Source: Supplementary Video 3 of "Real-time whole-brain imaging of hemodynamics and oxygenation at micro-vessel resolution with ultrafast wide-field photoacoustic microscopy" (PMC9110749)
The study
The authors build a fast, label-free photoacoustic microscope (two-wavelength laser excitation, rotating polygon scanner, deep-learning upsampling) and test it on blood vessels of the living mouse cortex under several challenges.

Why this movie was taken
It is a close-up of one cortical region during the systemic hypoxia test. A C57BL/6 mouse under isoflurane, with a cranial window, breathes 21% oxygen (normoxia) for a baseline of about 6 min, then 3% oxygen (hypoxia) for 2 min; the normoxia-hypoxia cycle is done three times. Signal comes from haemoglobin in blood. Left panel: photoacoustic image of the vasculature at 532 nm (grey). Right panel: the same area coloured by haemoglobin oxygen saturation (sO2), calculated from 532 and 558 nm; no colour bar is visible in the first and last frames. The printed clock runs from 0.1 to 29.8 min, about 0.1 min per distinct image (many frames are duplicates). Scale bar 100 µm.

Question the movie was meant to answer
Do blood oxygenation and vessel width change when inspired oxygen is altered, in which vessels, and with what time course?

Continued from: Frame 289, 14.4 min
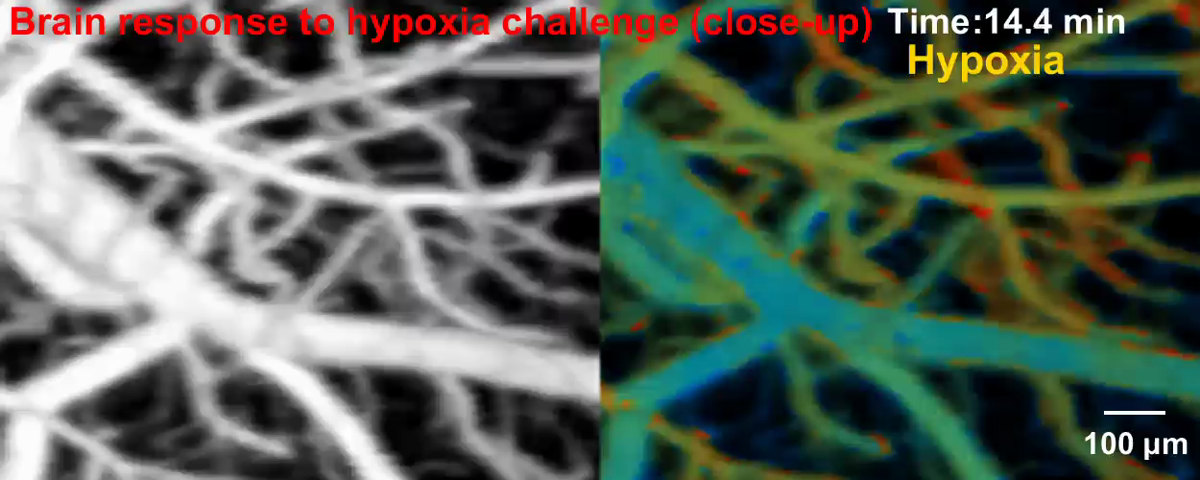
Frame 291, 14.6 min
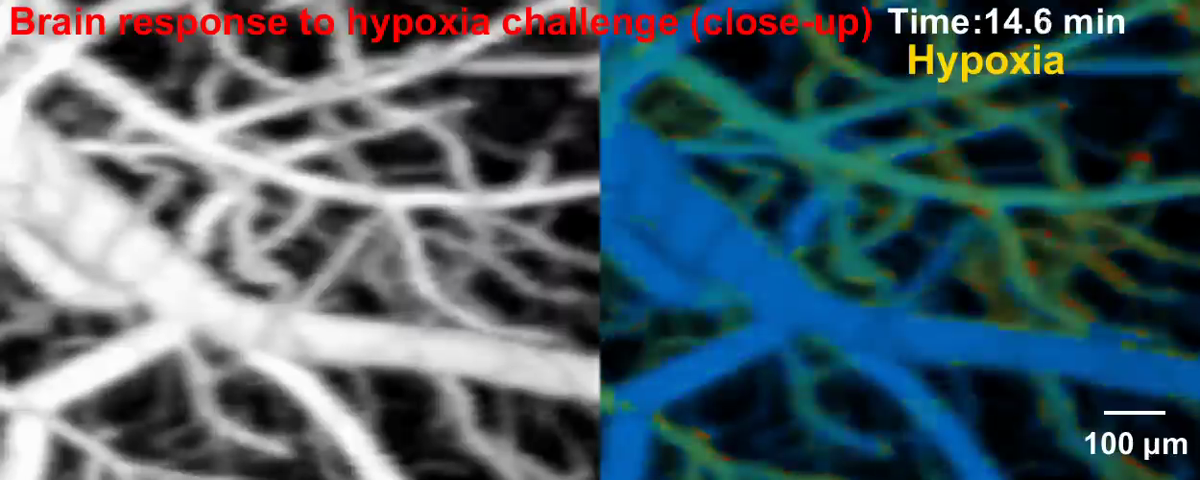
Arterial haemoglobin is still unloading in step with falling lung oxygen, and the veins reach the bottom of the map first because they started lower. The pial artery slides steadily, ending near the class the trunk vein held at 14.4 min. The trunk and one large tributary are mostly at the floor by 14.5 min, along with the slender venule and one short curling vessel. The other main tributaries, which started higher and probably drain tissue that extracts a smaller fraction of its oxygen, join them by 14.6 min.

The shared timing helps sort the small vessels: the short curling vessel falls with the veins and is probably a venule, while its neighbours keep the artery's class and are probably arterioles.

The artery-vein gap shows extraction continues, but clipped venous values mean its size can no longer be judged. This repeats the first challenge's sequence. The artery is now about 3% and the veins about 2% wider than at baseline, so dilation grows while saturation is still falling and trails it only by seconds.

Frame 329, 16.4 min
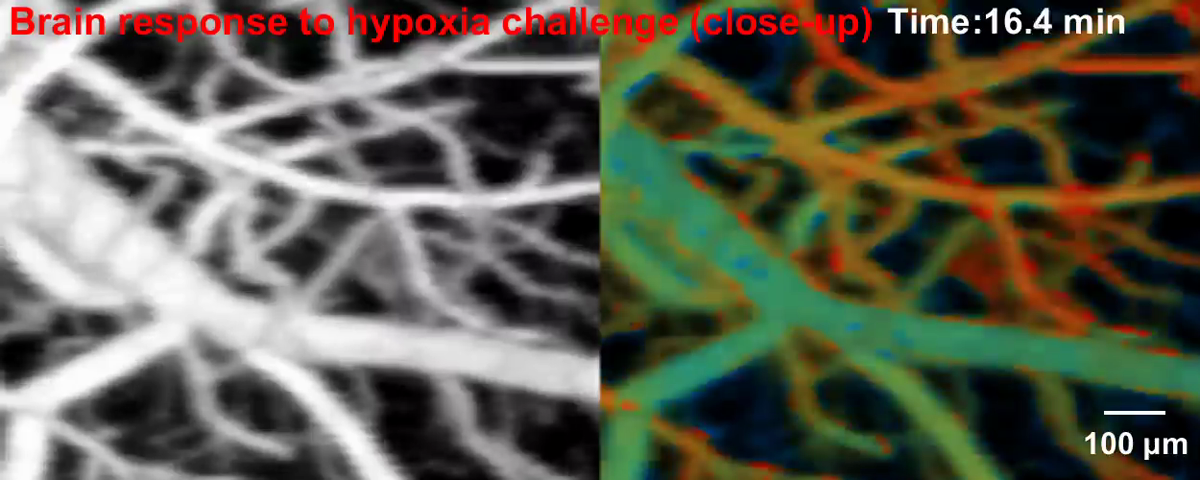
The cortex has gone through its deepest hypoxia and is already being resupplied. The arterial fall pauses for about 10 s near 14.7 min, perhaps with a deeper breath, then reaches the bottom of the map by about 14.9 min, joining the veins. Both stay there beyond the end of the hypoxia label and are still floored at 16.1 min. From about 16.3 min the artery leaves the floor first and the trunk vein follows within about 3-6 s; by 16.4 min the artery is in a high class and the trunk in a low-to-mid one. This lag then steep reloading repeats the first recovery: fresh gas must probably wash out the lungs before haemoglobin climbs its dissociation curve. The restored artery-vein gap shows tissue extracting oxygen, though clipping hid extraction during the plateau.

The short curling vessel recovers less than its neighbours, supporting its identity as a venule.

Dilation accompanies the plateau again: the artery is about 7% and the veins about 4-5% wider than baseline from 14.9 to 16.0 min, and all return to baseline width by 16.4 min as oxygen comes back. The repeat, in step with saturation, favours a true vascular response. The mean 532 nm signal of the trunk changes by only about 1%, too little to show more venous haemoglobin.

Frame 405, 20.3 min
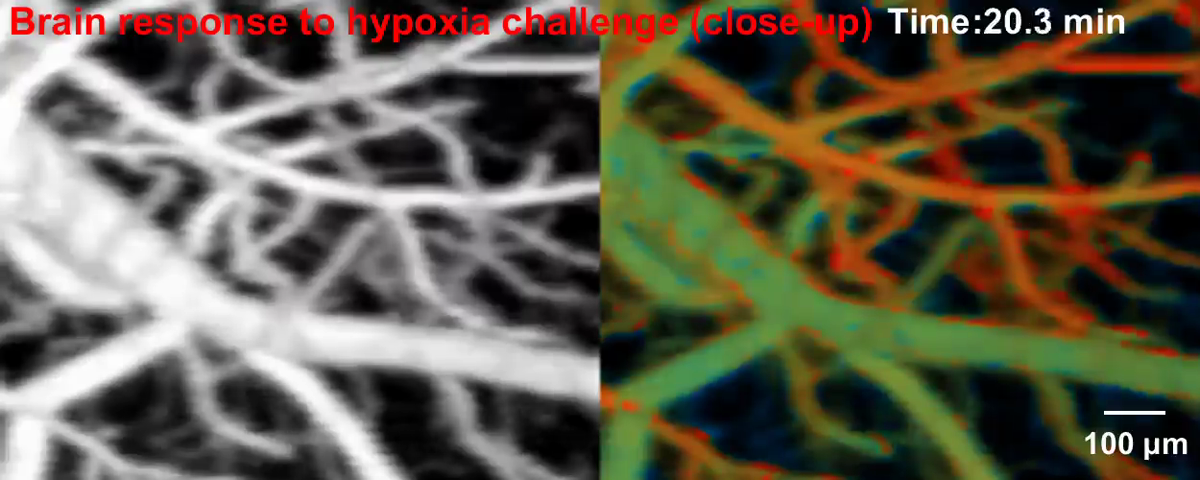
The cortex completes its second recovery, then returns to joint wavering around a level slightly below its best. By 17.2 min, the pial artery has nearly regained the top sO2 class and the trunk vein has climbed from low-to-mid to mid-range. Both stay fairly high to about 17.9 min, dip briefly at 18.1 min and again near 18.7 min, and recover almost fully at 19.1-19.2 min. They then fall by 19.7 min and nearly level off by 20.3 min. The slender venule follows the trunk, and the artery-vein gap persists, so extraction continues.

The early rise fits continued reloading of blood and depleted tissue. The later swings include the artery, so fading hyperaemia alone cannot explain them, and the second peak argues against a single overshoot that decays after hypoxia. Swings in breathing under isoflurane are a likely cause, but breathing is unmeasured and laser drift remains possible.

The last fall stays shallow, with no hypoxia label, so this is not a third challenge. Artery and veins stay within 1-3% of baseline width, so no dilation lingers.

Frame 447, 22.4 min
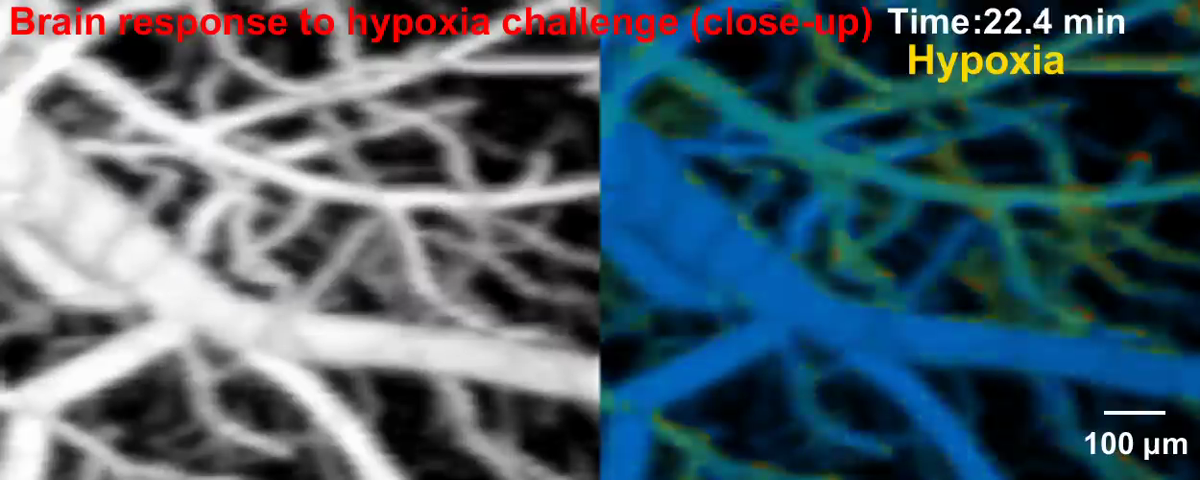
The third challenge has now reached the cortex, and the lungs are again sending out poorly loaded blood. Until 22.0 min, artery and veins only waver together: a slight dip near 20.7 min, a rise near 21.1 min, then a return to nearly the 20.3 min level. As the hypoxia label appears at 22.1 min, both rise briefly, as they did before the first two falls, so this rise probably belongs to the gas switch. The fall then starts within about 10 s, a shorter lag than before. By 22.4 min the pial artery has fallen below the class the trunk vein held at 22.0 min, and the trunk, its main tributaries and the slender venule are already at the map's floor. Washout plus the steep desaturation fits the earlier challenges, and a third repetition makes chance drift very unlikely.

A thin vessel beside the artery, intermediate during normoxia, sinks nearly to the floor while arterial side branches keep the artery's class; it is probably a venule. The artery-vein gap implies continuing extraction, though clipping hides its size.

Artery and veins are already about 3% wider than baseline at 22.4 min, and about 4-5% wider than just before the fall, so dilation starts almost together with desaturation.

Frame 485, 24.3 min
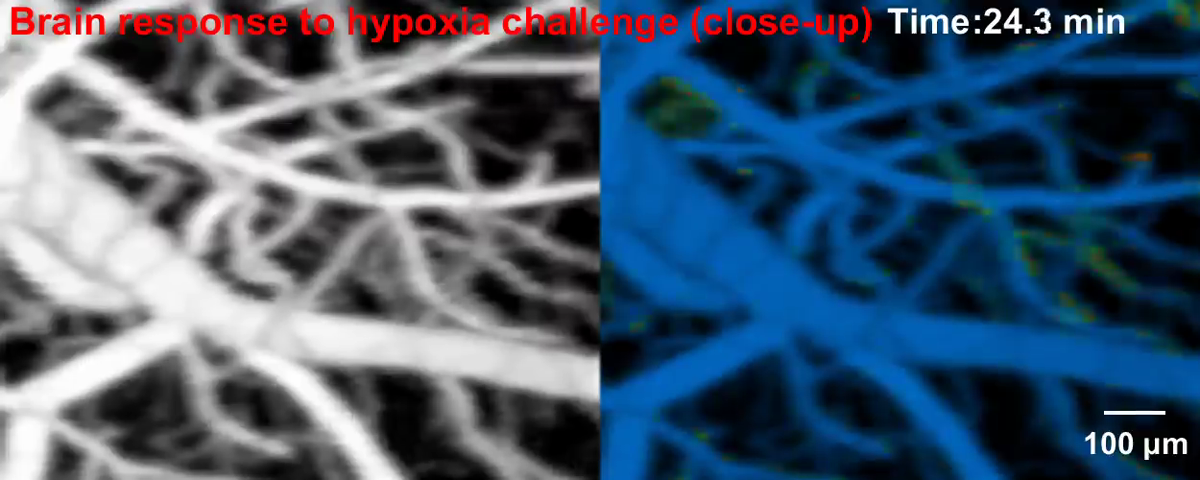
The cortex goes through its third deep hypoxia, and resupply may just be starting. Arterial blood keeps unloading after 22.4 min: by 22.6 min the pial artery and nearly all its branches have joined the veins at the map's floor, and they stay there through 23.9 min. Saturation could still be falling or drifting beneath that floor, so the plateau does not show a stable balance or an end to extraction.

By 24.3 min the hypoxia label is gone, but the main artery and trunk vein remain floored, consistent with lung washout lag. Only scattered fine vessels, and a short stretch where one seems to cross the distal artery, lift off. These sites also read high at 22.4 min, and a low-signal gap between artery and vein rises with them. Probably estimates biased high escape the clipped range first as arterial oxygen begins to return; noise is possible, and selective reoxygenation of these vessels is unlikely.

This challenge gives the largest dilation: the artery reaches about 10% and the veins about 7% above baseline near 23 min, about a minute after the label. Both ease slightly by 23.9 min, then narrow faster, to about 5% and 3% by 24.3 min. The early easing while saturation is still floored could mean falling blood pressure or partial return of tone; neither is measured.

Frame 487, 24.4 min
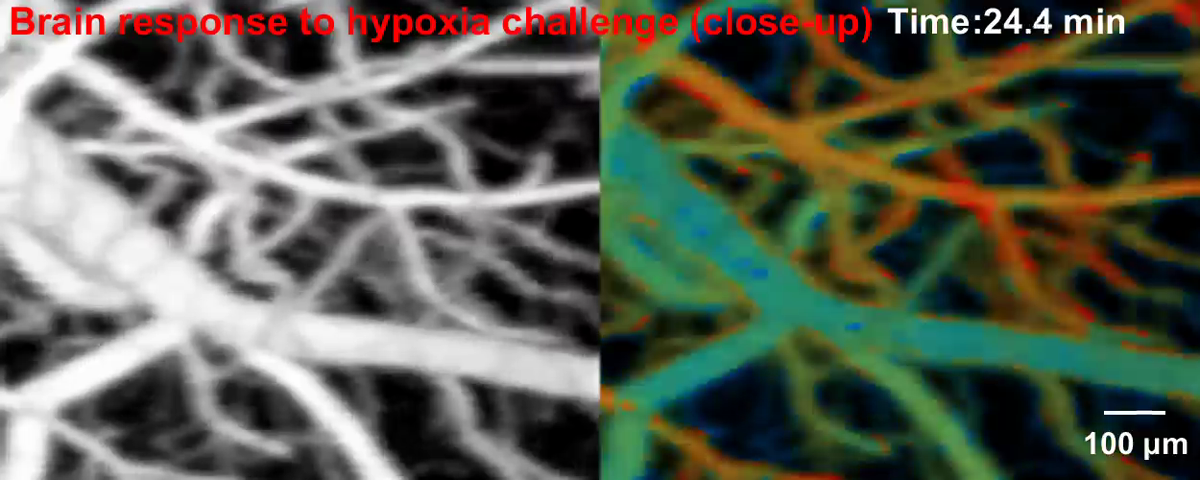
Well-loaded arterial blood has returned to the cortex, and within about one clock tick (roughly 6 s) its oxygen shows in the veins too. The pial artery and its branches climb first, from the floor to an intermediate class, while the trunk vein and largest tributaries stay floored. The artery then reaches a high class and the trunk rises to a low-to-mid one, with some tributaries above it. This third repetition fits lung washout, steep reloading of haemoglobin, then capillary transit and mixing in the trunk, although clipping still exaggerates the venous delay.

The short curling vessel and slender venule lag with the veins, strengthening their identification as venules. The scattered sites that lifted early still read above the artery, supporting estimate bias rather than selective reoxygenation.

The reopened artery-vein gap shows continuing extraction. The dilation ends in the same seconds: the artery narrows from about 5% to 1% above baseline width and the veins from about 3% to baseline. The trunk's 532 nm signal falls by only about 1%, so it says little about venous haemoglobin content.

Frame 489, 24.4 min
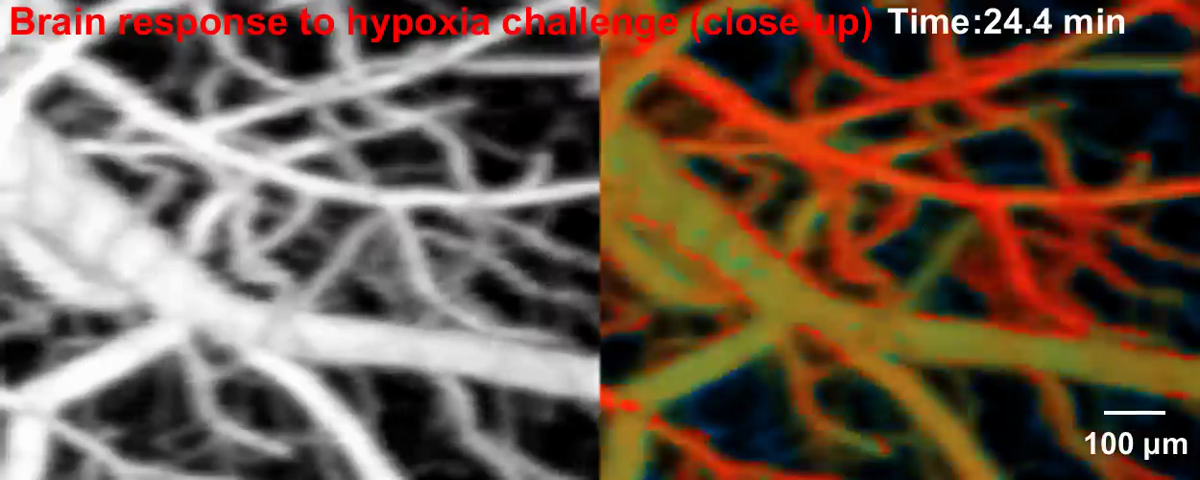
The veins are now refilling with oxygen as fast as the artery. Within the same clock tick (about 6 s), the pial artery and its branches reach the top of the sO2 range, and the trunk vein climbs from low-to-mid to mid-range, with most of its rise coming early in the tick. Arterial haemoglobin is probably reaching the flat upper part of its dissociation curve, where more lung oxygen adds little saturation, while venous haemoglobin is still on the steep part. As depleted tissue refills, more of the delivered oxygen passes through to the veins. Flow raised by hypoxia could add to this, but flow is not measured.

The slender venule rises but ends below the trunk, so the tissue it drains may extract more or refill later, although small-vessel bias is possible. A faint haze beside one arterial branch also rises, perhaps from unresolved capillaries or from blur of that branch.

The artery-vein gap persists, so extraction continues. Artery and veins settle back into their normoxic width range, so the dilation is over while venous saturation is still climbing.

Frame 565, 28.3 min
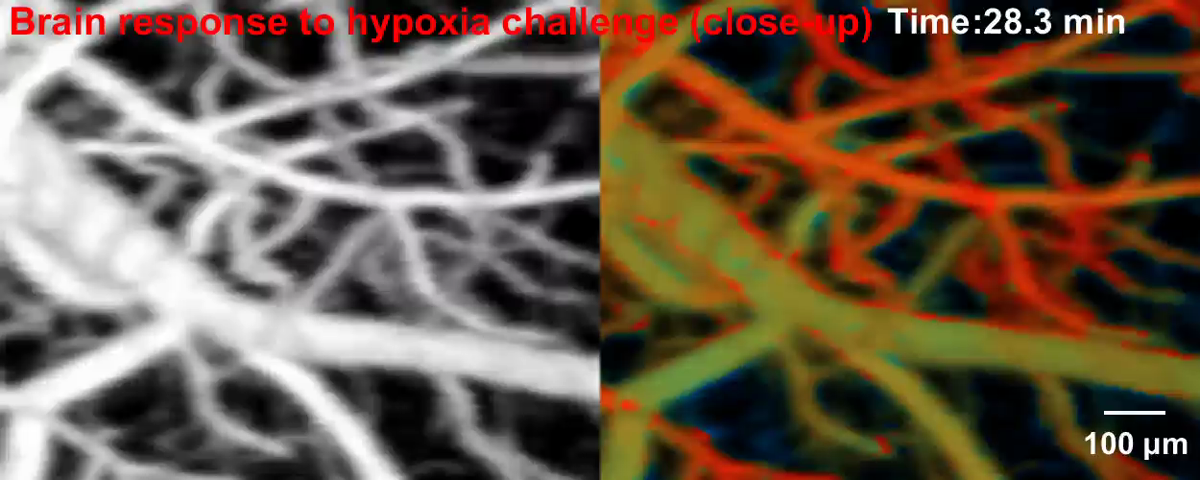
The third recovery does not settle at its 24.4 min peak: breathing 21% oxygen, the cortex slips back into the joint wavering seen between challenges. Around 25.2-25.5 min the trunk vein has fallen clearly and the pial artery slightly. Both recover by 25.9 min, dip again near 26.2 and 26.7 min, reach their best at about 27.6 min, and ease slightly by 28.3 min. Fading hyperaemia could contribute to the early venous fall, but not to the artery's part in it or to the rebounds. Small swings in arterial oxygenation would move both vessels, with the veins moving more because their haemoglobin lies on the steeper part of its dissociation curve. Laser drift remains possible.

The slender venule wavers around a nearly constant level and usually reads below the trunk, with no sustained rise. In the first baseline it read well above the trunk. It has not regained that level, so its tissue may extract more than before, or the small-vessel estimate may have shifted.

The artery-vein gap persists. Artery and veins stay within about 1-2% of baseline width, so neither dilation nor marked constriction lasts.

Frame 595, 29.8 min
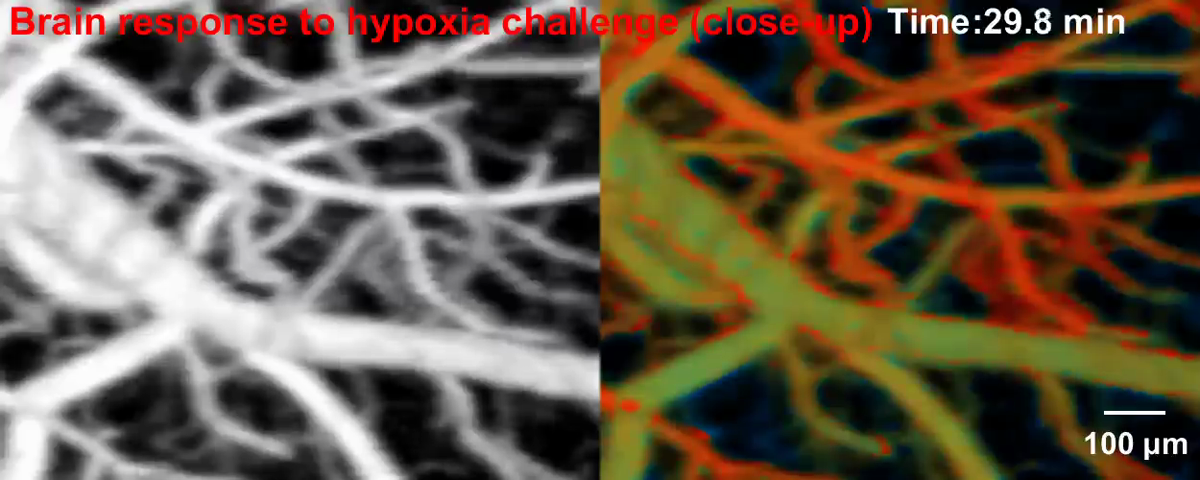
The cortex ends in normoxia with oxygen supply and tissue extraction roughly steady over these last minutes. The pial artery and trunk vein ease slightly to about 29.0 min, partly recover by 29.3 min, then slip again by 29.8 min. This shallow joint change matches the earlier wavering, so small swings in arterial oxygen or laser drift remain the likely causes. The artery-vein gap persists but is narrower than in the first six minutes: the trunk now reads higher than its early average, and the artery slightly lower. Lower oxygen use or higher flow could do this, as could slow drift. The slender venule goes the other way, reading lower than early on and slightly below the trunk. The short curling venule keeps a venous reading beside its arteriolar neighbours.

Artery and veins remain within about 2% of baseline width. Across three challenges they desaturate and reload repeatedly, with lags that fit lung washout and steep changes that fit haemoglobin's dissociation curve. Each time the artery also widens by about 7-10% and the veins by about 4-7%, starting with the saturation fall or within seconds of it and ending as oxygen returns. Isoflurane therefore leaves some dilator reserve. Any change in flow remains unmeasured.

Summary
Inspired oxygen sets how fully haemoglobin loads in the lungs. A pial artery carries that blood over the cortex, tissue extracts part of its oxygen, and venules and a trunk vein drain the rest. During normoxia (0.1-6.0 min), artery and vein kept a clear saturation gap while wavering slightly together. Each 3% oxygen challenge (falls near 6.5, 14.4 and 22.4 min) desaturated the artery within seconds to tens of seconds. The veins fell with it, reached the map's floor first because they started lower, and the artery then joined them. At each return to 21% oxygen (8.3, 16.4 and 24.4 min), the artery reloaded steeply and the veins followed within about 6 s. Lung washout, haemoglobin's steep dissociation curve and capillary transit probably explain these lags and speeds. The vessels also dilated in every challenge, the artery by about 7-10% and the veins by about 4-7%, and returned to baseline width as oxygen came back. Between challenges saturation wavered, and the gap persisted to 29.8 min.

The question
For oxygenation the answer is clear: saturation falls and recovers reversibly, three times, in artery, arterial branches, venules and veins. Normoxia (0.1, 14.2, 29.8 min), falling hypoxia (22.4 min) and recovery with the artery ahead (8.3 min) show this. The falls begin roughly 20, 20 and 10 s after the labels, and recovery starts about 15-20 s after each label ends. The depth of hypoxia and the exact venous delay are hidden by the map's floor, and reliability drops in fine vessels.

Width changes too, although too little to notice by eye. The pial artery (about 32-43 µm wide) gains roughly 2-4 µm and the trunk vein and tributaries roughly 2-5 µm, against about 1% variation in normoxia. Widening starts together with the arterial fall or within about 10 s of it, holds while blood is desaturated, and reverses within about 10-15 s of arterial reloading. Edges stay sharp and dim vessels do not brighten consistently, so blur or a gain change is unlikely. The authors' whole-cortex diameter traces for the same challenges rise by about 3-5%. Relaxation of arterial smooth muscle by adenosine and ATP-sensitive K⁺ channels is a known route (PMC12013793); the veins probably distend passively. The finest vessels are too small to judge, and flow is not measured.

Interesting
1. The artery-vein gap is narrower late in the movie: after 27 min the trunk vein reads higher than in the first six minutes, although the artery reads slightly lower. Yet the slender venule and the short curling venule read lower after the first challenge than before it. Higher flow or lower oxygen use with local redistribution could cause this, as could slow drift or small-vessel bias; confidence is low to moderate. Test with flow measurements and a time-matched normoxic control.

2. The trunk vein reads below its visible tributaries at 0.1 min. Mixing requires some less saturated inflow, perhaps upstream or from deeper cortex, unless signal saturation biases large vessels. Confidence is low to moderate. Test with flow-weighted mass balance, depth-resolved imaging and blood phantoms.

3. Saturation rises briefly in artery and veins just before each fall (6.3, 14.2 and 22.1 min), soon after or as the hypoxia label appears. Three repeats tied to the gas switch make random laser drift unlikely. A deeper breath or a change in gas flow during switching could lift arterial loading; confidence that the rise is real is moderate, and its cause is a guess. Test by recording breathing, inspired oxygen and pulse oximetry, and by switching between two lines of the same gas.

